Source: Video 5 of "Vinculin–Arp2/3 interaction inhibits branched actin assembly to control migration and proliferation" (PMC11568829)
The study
The authors edit the vinculin gene in MCF10A cells, a human mammary epithelial line that is immortalized but not transformed. They compare parental cells with vinculin knock-out cells, and with cells carrying a point mutation that impairs vinculin binding to Arp2/3, in tests of protrusion, migration, cell-cell contacts and proliferation.

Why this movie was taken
To watch cell-cell interactions in a 3D setting rather than on rigid glass or plastic. Cells were plated on a collagen type 1 gel, covered with a second collagen layer and kept in medium for 1 day before imaging. Left panel: parental MCF10A. Right panel: vinculin knock-out (labelled KO; clone KO2). Phase contrast, no fluorescent marker. One frame every 10 min; the printed clock runs from 0 to 1430 min. Scale bar (lower right) 15 µm. The caption cites Fig 4E, but the text places this experiment in Fig 5E.

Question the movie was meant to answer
How do cells with and without vinculin move and interact with their neighbours over about a day in a collagen gel?

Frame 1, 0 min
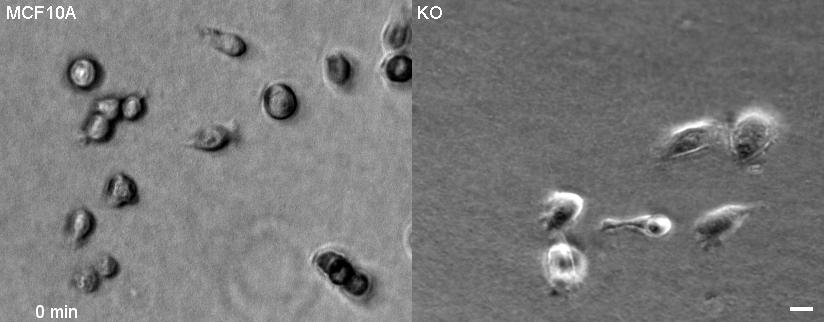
These mammary epithelial cells sit between two layers of collagen I, a soft fibrous matrix that they can grip through integrins, pull on and crawl through, while cadherins hold neighbours together. From other work, vinculin serves both attachments: it binds talin at integrin adhesions and α-catenin at adherens junctions, connecting each to contractile actin, and it can also bind Arp2/3, which builds the branched actin that pushes membrane forward. Losing vinculin could therefore alter traction, protrusion and cell-cell cohesion at once, and the movie asks how that balance plays out when cells meet.

After a day in the gel, most parental cells are compact and rounded, some already touching in twos and threes, and only a few extend short processes. Such groups could be sisters from a division or cells that met; one frame cannot say. Several knock-out cells are more elongated: one has a rounded body with a long, thin process ending in a small widened tip, probably gripping collagen, and another tapers to a point. So vinculin is not required to polarize or extend processes here. Two knock-out pairs lie close together, but whether they have formed junctions is unclear. With so few cells, and different optical contrast between panels, shape differences remain provisional; motion must come from later frames.

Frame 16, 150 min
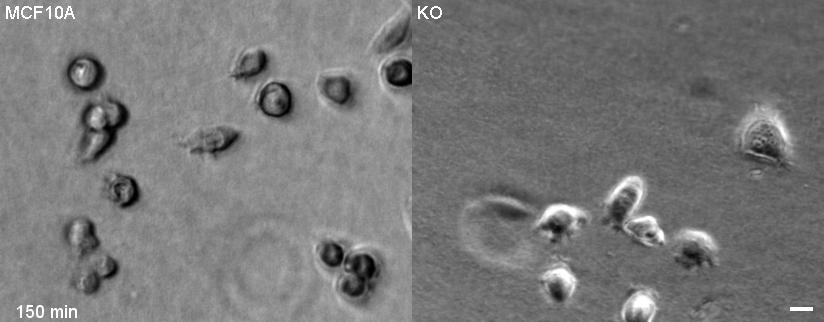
The knock-out cells are travelling and exchanging neighbours, while most parental cells change shape or rearrange locally. Both knock-out pairs come apart within about 80 min. One elongated member of the upper pair then crawls roughly 60 µm toward the cell with the long process, reaching it by about 150 min. Vinculin is therefore not essential for traction in this gel, presumably because talin and other linkers still couple integrins to actin. The process holds until about 100 min, then is drawn into a nearly stationary body, suggesting adhesion release plus actomyosin contraction. Whether the arriving neighbour triggered this is unclear. Another cell comes up to the opposite end around 80 min, then backs away, so closeness has not yet meant lasting adhesion.

Parental cells make and break contacts too. The lower-left cell, separate at the start, reaches down to the small pair by about 50 min, stays joined to it by a waist until about 110, then lets go, stretches to the round cell above at 120 and retracts. The dark row of three folds into a tighter cluster, and the upper-left three rearrange while touching, perhaps held by stronger junctions, though lower motility could also explain it.

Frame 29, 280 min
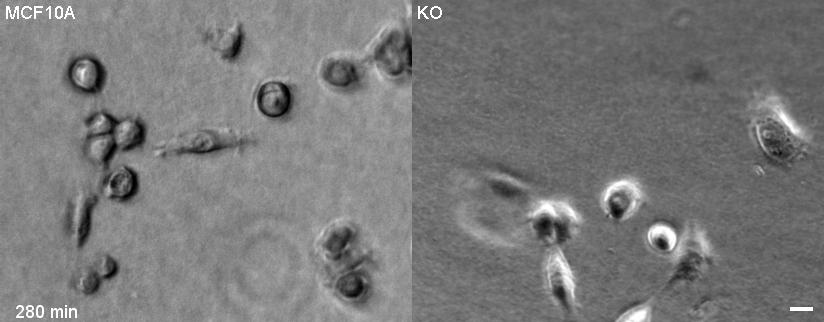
A knock-out cell divides: it loses its ragged edge, becomes a smooth sphere by 240 min, is two round daughters by 260 min, and both are spreading side by side by 280 min. Mitotic rounding normally involves dismantling integrin adhesions and stiffening the actin cortex, so this cell can apparently release and rebuild its grip without vinculin. The daughters' closeness follows from division and does not yet show durable adhesion.

Other knock-out contacts last an hour or less. The pair that met by 150 min stays touching until about 210 and is apart by 220; one member then rounds up, perhaps for mitosis or simply from detachment. Two lower cells reach each other at about 200-210 min, lie end to end from 220 to 250, part at 260, then are linked again by a thin process.

Among parental cells, the lower-left cell stands clear of the small pair from about 180 min, sends a tapered process back to it at 250-270 and is a free spindle by 280, so it visits rather than belongs to that pair. The trio above it rearranges yet stays together, consistent with junctions that allow neighbours to slide. The isolated central cell extends processes at both ends, so parental cells also polarize here.

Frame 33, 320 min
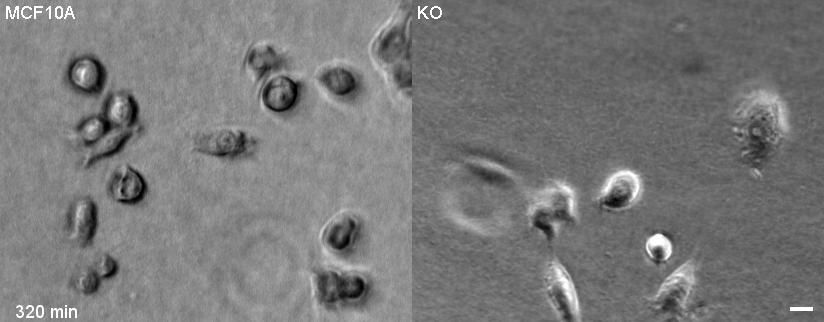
Contacts are being made and lost in both populations, so separating from a neighbour is not special to the knock-out. An upper parental cell crawls to a stationary round neighbour, reaches it by about 300 min and is still against it at 320. Cadherin junctions may be forming, but 20 min is too short to tell. The lower-left spindle touches the round cell above at 290-300 min, then withdraws. In the upper-left trio, one member stretches into a spindle while staying with the others, which fits junctions that tolerate remodelling. In the lower-right group one cell now stands apart from the other two. The isolated central cell draws in its processes.

Among knock-out cells, the daughters stay together as they spread, and one remains joined to the elongated cell below by a process that reached it at about 270 min and thins to a thread by 320 as the two draw apart. The thin bridge between the two lower cells is gone by 290 min. The upper-right cell forms a broad leading edge; in MCF10A, persistent lamellipodia depend on Arp2/3 [PMC4072770], so that machinery probably works here without vinculin. The rounded cell remains spherical without dividing, leaving mitosis or detachment unresolved.

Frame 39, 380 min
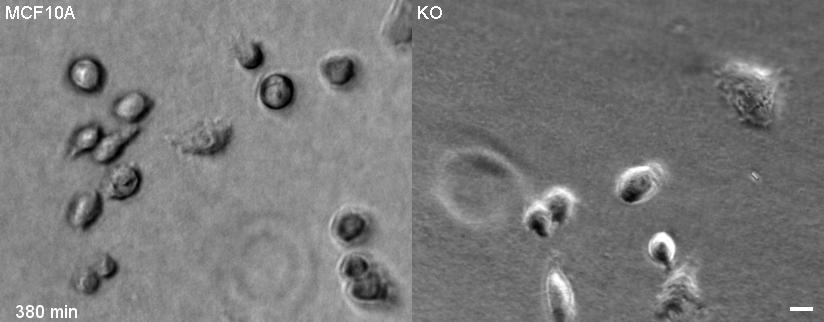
Both populations keep remodelling their contacts, and the parental groups loosen for now. The upper parental cell that had crawled to a round neighbour sends thin processes away from it at about 340 min, compacts, and lets go at about 370, so that contact lasted roughly 60-70 min. The upper-left trio loses a member at about 360-370 min while the other two stay joined. In the lower-right group one cell remains a few micrometres from the other two, which roll over each other without parting. Junctions, if present, therefore hold some neighbours and not others.

In the knock-out, the two daughters shift between spread and compact shapes yet remain side by side some 120 min after division, so lacking vinculin does not force rapid separation. The rounded cell tapers toward its lower neighbour from 330 min and stays near or against it; without any division, mitosis now looks less likely. The upper-right cell advances about 25 µm behind a broad front while its rear narrows, probably coupling actin-driven protrusion to rear contraction.

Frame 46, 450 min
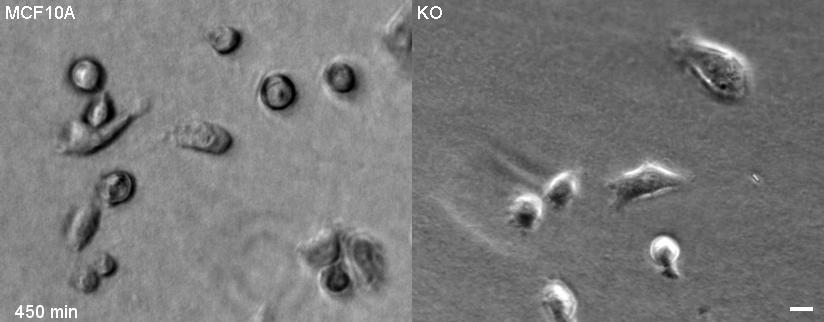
The clearest event is in parental cells: the three lower-right cells close the gap between them and fold into a compact trio. One member of the lower pair rolls around its partner by 400 min, wedges beneath the upper cell by 420, then spreads a ruffled edge outward while the upper cell flattens along its far side. All three now lie against one another. Cadherin junctions that extend while cells slide would fit, though contact alone does not prove them. In the upper-left trio, the separated member is back by 390 min, so parental cells can leave and rejoin; the cells now overlap too closely to follow individually.

Among knock-out cells, the rounded cell's lower neighbour withdraws by about 420 min and leaves view, while the rounded cell keeps a short tail. The daughters reshape and drift further apart, now barely touching some 190 min after division. The central cell spreads from an oval into a two-pointed form, so it still grips collagen without vinculin.

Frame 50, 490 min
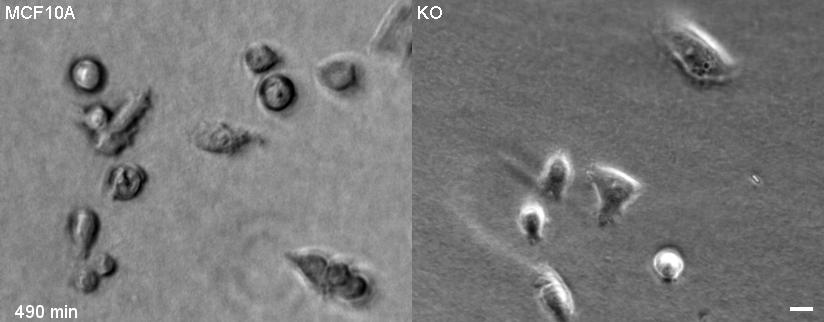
Contacts in the parental panel are reversible: the upper cell that pulled clear by 380 min crawls about 25 µm back to its round neighbour and lies against it by 490 min. Repeated visits suggest that these cells can engage and release, although chance meetings between wandering cells could look the same. The lower-right trio stays joined as its outermost cell draws in its ruffled edge; by 480 min the three form a row with a tapered process at one end. Their shared reshaping supports real cohesion more than mere closeness does. The spindle, meanwhile, leaves the round cell and tapers toward the lower-left pair it once left.

The knock-out daughters remain close until about 480 min, then a clear gap opens by 490, some 230 min after division. The central cell turns from a two-pointed form into a fan with a trailing tail, showing that protrusion and retraction can be redirected without vinculin. The rounded cell retracts its tail and is nearly spherical again, so mitosis remains possible but unproven.

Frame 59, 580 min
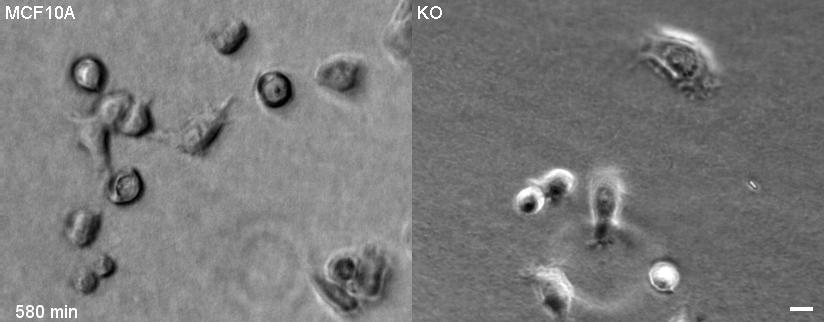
Knock-out cells now repeatedly renew contacts. The two daughters touch at 500 min, part by 520, meet again by 540–550, separate at 560 and are touching at 580, so the gap at 490 was not a final separation. Without vinculin they can still engage and release, but nothing shows that these touches mature into adherens junctions. The upper daughter also comes up against the central cell around 520 and 560 min, then draws back. That central cell narrows from a fan into a long body with a broad front and a forked tail, yet barely advances, probably because its rear stays anchored. The rounded cell has stayed spherical about 90 min without dividing, making mitosis less likely.

Parental contacts are just as changeable. The upper cell leaves its round neighbour by 520 min, so its return was brief. The upper-left trio separates into a pair and a single cell, which by 580 bridges from the pair toward the round cell below. The lower-right trio spreads long processes but remains together, strengthening the case for cohesion there.

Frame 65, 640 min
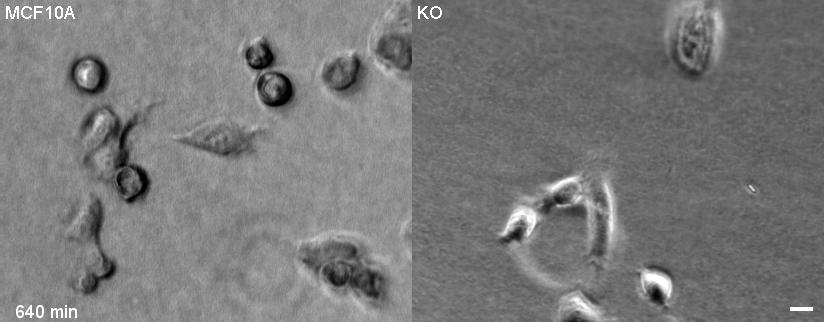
Knock-out cells move from paired touching into a short chain. The daughters stay together until about 610 min and separate by 630, as the upper one tapers toward the central cell. By 640 it spans the gap, meeting the central cell at its front while its rear tail reaches back to its sister. The central cell stretches into a long band, probably because protrusion outpaces rear release. So without vinculin, cells can touch two neighbours at once, though whether these contacts bear load is unknown. The rounded cell grows pointed ends from 600 min without dividing, so its long rounding was probably weak attachment, not mitosis.

Parental cells also probe at a distance. The central cell's thin process reaches the upper-left group until about 630 min, then is drawn back. The lower-left cell touches the round cell above at 610-620, retracts, then sends a process down to the small pair. The upper cell visits its round neighbour a third time, by 610, and is still against it at 640, compacted. The lower-right trio rearranges without separating, again supporting cohesion.

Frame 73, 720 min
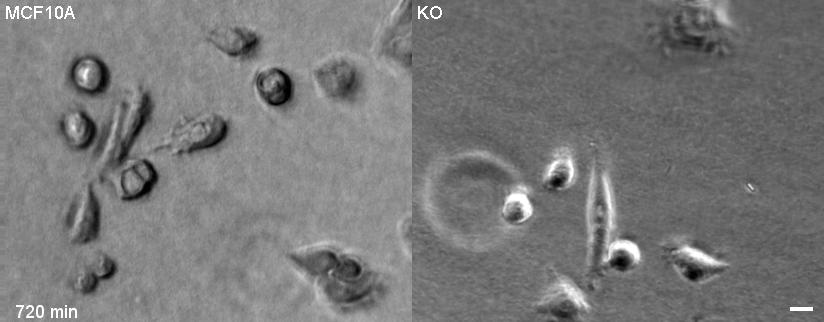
The knock-out chain breaks up while a new contact forms at the central cell's other end, so without vinculin these cells change partners rather than build a stable group. By 650 min the upper daughter has drawn back from the central cell and rests against its sister; it keeps that contact to about 660, then moves off, and by 720 it stands clear of both. Meanwhile the formerly rounded cell elongates and crawls, meets the central cell's lower end by about 690, then compacts against its flank, some 30 µm from where it began. That directed crawl shows it has regained traction. A newcomer briefly trails behind it, then parts. The central cell stretches to roughly 90 µm with little net movement, probably anchored at both ends.

Parental contacts also turn over: the upper cell has left its round neighbour by 670. In the upper-left trio one member rounds up apart, while the others appear to align as parallel spindles. The round cell just below them is bounded by a dark ring around one or two clear inner compartments, probably vacuoles or a cell already taken in. The lower-right trio folds into a tighter whorl, its cohesion now lasting about 270 min.

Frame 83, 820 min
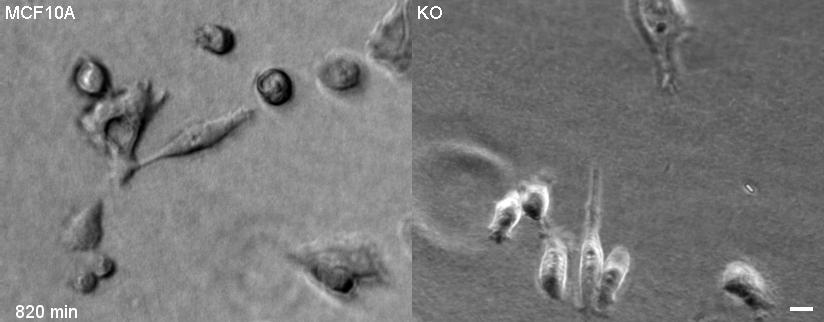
Both populations gather into larger groups, now including the knock-out. The two knock-out daughters, apart at 720 min, touch again by 770 and stay together to 820, each putting out a ragged process downward. A cell crawls in from below behind a ruffled front, reaches the central cell's side by 800 and lines up with it, while the upper daughter's process nears its tip. The formerly rounded cell still lies along the central cell's other flank, about 130 min after arriving, so lacking vinculin does not limit cells to brief touches. Its end-to-end link with the returning newcomer lasts only from about 740 to 790.

Parental cells cluster too: spindles of the upper-left group curl around the round cell below, which joins them by 790, and the nearby round cell spreads into the group by 820. The central cell stretches to about 80 µm, its tail at the cluster's edge and its front near the upper round cell, probably anchored at both ends. The upper cell makes another short visit to that neighbour. The lower-right trio flattens but stays together.

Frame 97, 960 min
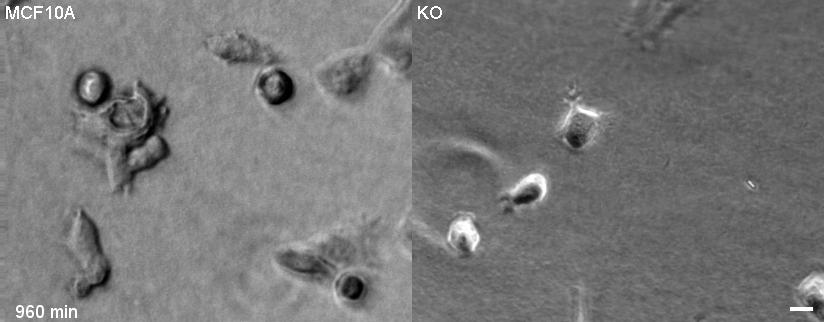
The knock-out group breaks up and its members scatter, whereas the parental cluster draws in another cell. The cell that came up from below leaves the central cell's side by 840 min, climbs behind a broad, ruffled front, slides past the upper daughter at about 910, stays linked by its tail at 940 and is clear by 960. Its roughly 80 µm journey, faster in the second half, requires coordinated protrusion, traction and rear release without vinculin. After that encounter the upper daughter reverses its ragged edge and heads back down, perhaps a contact-triggered repolarization. The daughters separate by 840. The central cell and its flank partner drop out of view still side by side, so that contact's true lifetime is unknown.

The parental central cell stays stretched until about 930, then loses its front grip and contracts into the cluster by 940-960, probably through actomyosin tension on its anchored rear. In the lower-right trio a member that has long been round stays in place while its two neighbours draw off it, leaving a gap of several micrometres at 920-940 before one reaches back by 960. So this trio can part too. The lower-left cell settles against the small pair from about 890.

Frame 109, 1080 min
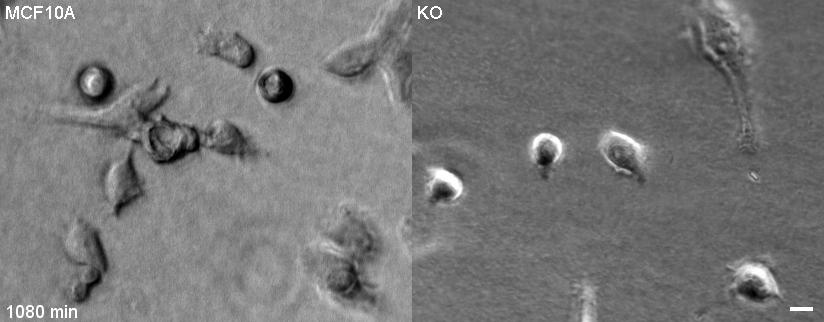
The parental cluster now opens into a branching group: its cells spread outward as spindles from about 1000 min, while a rounded, ring-bounded member rolls around their bases. By 1080 one cell lies below, held to the group by a thin neck, and another is joined to the rounded member only by a narrow neck. Traction on collagen is probably pulling against cell-cell adhesion, so gathering was again temporary. In the lower-right trio, the neighbours that had drawn away close again on the round member by 970-980 and flatten around it from 1000; it stays round and does not divide, which fits adhesion that re-forms after a break. The upper cell makes its longest visit to its round neighbour, from about 980 to 1070, and is gone by 1080.

Knock-out cells repolarize mostly alone. The upper daughter nearly reaches its sister at 980, then retreats, crawling and rounding in turn. The climbing cell reverses, its old front becoming a thin retraction fibre by 1040 as it broadens downward, so residual attachments form and release without vinculin. A large cell entering from above extends a process of roughly 60 µm, while another climbs in from below.

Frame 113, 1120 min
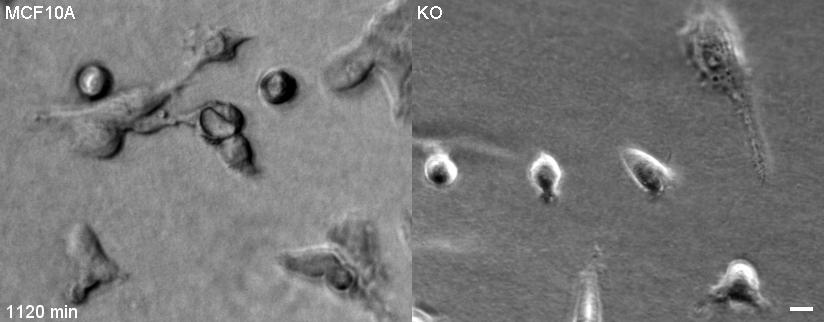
The parental group is stretching into a network of tethers rather than simply dispersing. Its rounded member shifts about 30 µm outward with the narrow-necked cell, which swings from beside it to beneath it, while a strand to the cluster draws out and thins but still appears intact at 1120 min. That fits adhesion strong enough to hold a stretched connection, though a retraction fibre could look the same. The lower cell releases its outer tip from 1090 min, rounds and is drawn up along its thin neck against the cluster by 1110-1120, probably by actomyosin contraction. A spindle meanwhile extends to the upper cell, bridging it by about 1110-1120. The lower-right trio spreads a pointed process but stays together.

The knock-out cells make no clear new contacts. The large upper cell's process advances about 20 µm, the lower one climbs, and the lower-right cell rebuilds a fringed downward edge, so protrusion continues without vinculin. With so few neighbours in reach, isolation alone does not show weaker adhesion.

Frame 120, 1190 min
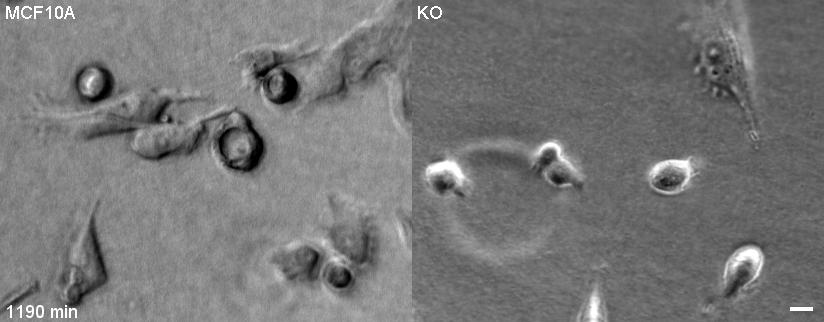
A knock-out cell divides: the small cell between its two nearest neighbours draws in its tail, is a sphere by 1150 min, is two smaller spheres by 1170, and its daughters are already putting out ragged processes by 1190 while still touching. Followed back, it is the upper daughter of the 260 min division, so it has completed a cycle of about 15 h without vinculin. The lower-right knock-out cell abandons its downward fringe and moves upward, trailing a tail.

In parental cells, the spindle's bridge to the upper cell breaks by 1140, so that link lasted only briefly. The upper cell then compacts against the round neighbour, which the large right-hand cell also reaches. The narrow-necked cell slides beneath the rounded member and is lost within its outline by 1160. The ring and clear interior were there before the two met, so this cell did not create them; overlap or partial wrapping is the likelier reading, with the compartment itself perhaps a vacuole or an earlier engulfment. A cluster cell shifts about 30 µm along the former strand after 1160, perhaps using it as a track. The lower-right trio spreads apart but stays in contact.

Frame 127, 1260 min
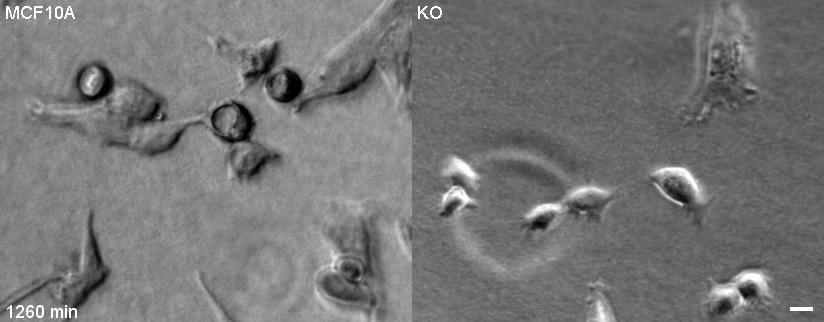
Knock-out cells proliferate in a burst: two more divide, making three divisions in about 80 min. The lower-right cell pulls in its tail, is a sphere by 1200 min and two daughters by 1220; the left-hand cell rounds by 1220, is furrowing at 1240 and is two cells by 1250. Both pairs soon put out ragged edges, so rounding, cytokinesis and respreading proceed without vinculin. The left-hand cell follows back to the lower daughter of the 260 min division, whose sister divided at 1170; sisters cycling in about 15 and 16.5 h explain much of the burst, while the lower-right cell came in from the field's edge. The earlier daughters spread in opposite directions yet stay joined at a narrow waist about 90 min after division, perhaps by adhesion or a midbody remnant.

In parental cells, the narrow-necked cell re-emerges intact by 1240 as a ragged cell beneath the ringed sphere, which favours overlap or temporary wrapping over lasting engulfment. The cluster cell keeps a thin link to that sphere. The lower-right trio folds compactly again, its members overlapping. At lower left a thin process arriving from the field's edge meets the spindle and pair at about 1230-1240.

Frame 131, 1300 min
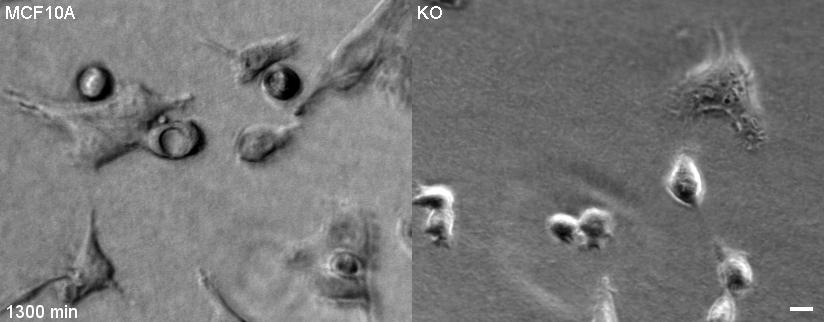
The parental tether behaves as a load-bearing link: between 1270 and 1300 min it shortens and broadens while the sphere travels roughly 35 µm back to the cluster, leaving the ragged cell behind. Actomyosin contraction of a cell anchored in the cluster probably reels it in, which favours real attachment over a passive retraction fibre. At 1300 a round body sits off-centre inside a crescent continuous with the tether. The sphere keeps this inner compartment after parting from the ragged cell, so that cell is not what fills it; a large vacuole or another, earlier engulfed cell could look alike. The abandoned ragged cell extends a process to the large right-hand cell's tip. The lower-right trio flattens around a round member, still together.

In the knock-out, all three daughter pairs stay together, the oldest about 130 min after division, while its members spread and then compact. One lower-right daughter crawls upward and meets the thin tail of the cell above by 1290, a link barely traceable at 1300. The large upper cell shifts its broad, ruffled front downward, leaving retraction fibres behind, so vinculin-free cells still repolarize and contact neighbours.

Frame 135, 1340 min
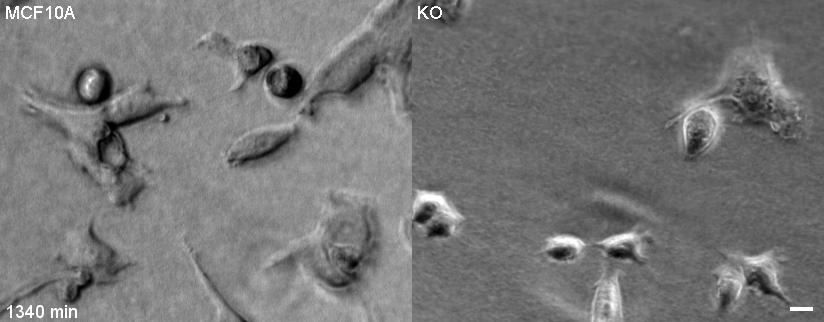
The knock-out cells form new contacts while sister cells crawl apart on a thread. The small upper cell climbs about 30 µm, reaching toward the large cell by 1310 min. From 1320 that cell sends out a side arm, and by 1340 the small cell is tucked beneath it, touching or nearly so. The central daughters flatten and pull in opposite directions, leaving a strand roughly 10 µm long at 1340, about 170 min after division. This is probably a midbody remnant or stretched adhesion, so their closeness need not mean strong junctions. The lower-right daughters spread side by side; their link to the cell above is gone by 1310.

In parental cells, the ringed body is drawn about 40 µm further into the cluster at a steady 1 µm/min, consistent with sustained actomyosin pulling. It narrows to an oval while a lobe spreads beneath it, so the inner compartment is deformable, but inner cell or vacuole remains unresolved. In the large right-hand group a smooth sphere about 25 µm across stands out at 1310-1320 and is gone by 1330, as brief as mitotic rounding, though no daughters can be resolved. The abandoned cell becomes a smooth spindle still linked to that group's tip. The lower-right trio flattens without separating.

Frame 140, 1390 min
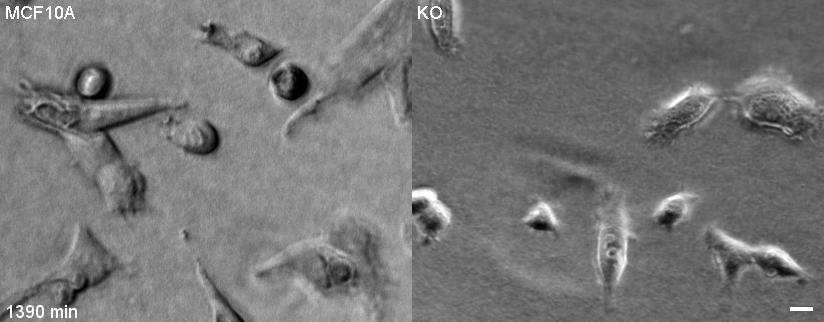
The knock-out sisters complete their separation, while a newly met pair now pulls apart on a tether. The strand between the central daughters is lost by about 1360 min, and their centres move from roughly 40 to 90 µm apart as an elongated cell climbs into the gap. Whether that cell prompts their departure is unclear. Above, the small cell lies against the large one until about 1370, then spreads a ruffled front away from it, leaving a thin bridge at 1390. The contact therefore holds some tension without vinculin, though a retraction fibre could look the same. The lower-right daughters stay joined as a chain.

In parental cells, the abandoned spindle detaches from the right-hand cell by 1350, rounds, then crawls about 35 µm, ragged edge first, toward the cluster's extended arm, stopping just short of it at 1390. The ringed body reaches the cluster by 1360 and flattens along the opposite arm while the lower lobe stretches out; cell or vacuole remains unresolved. The lower-right trio still overlaps.

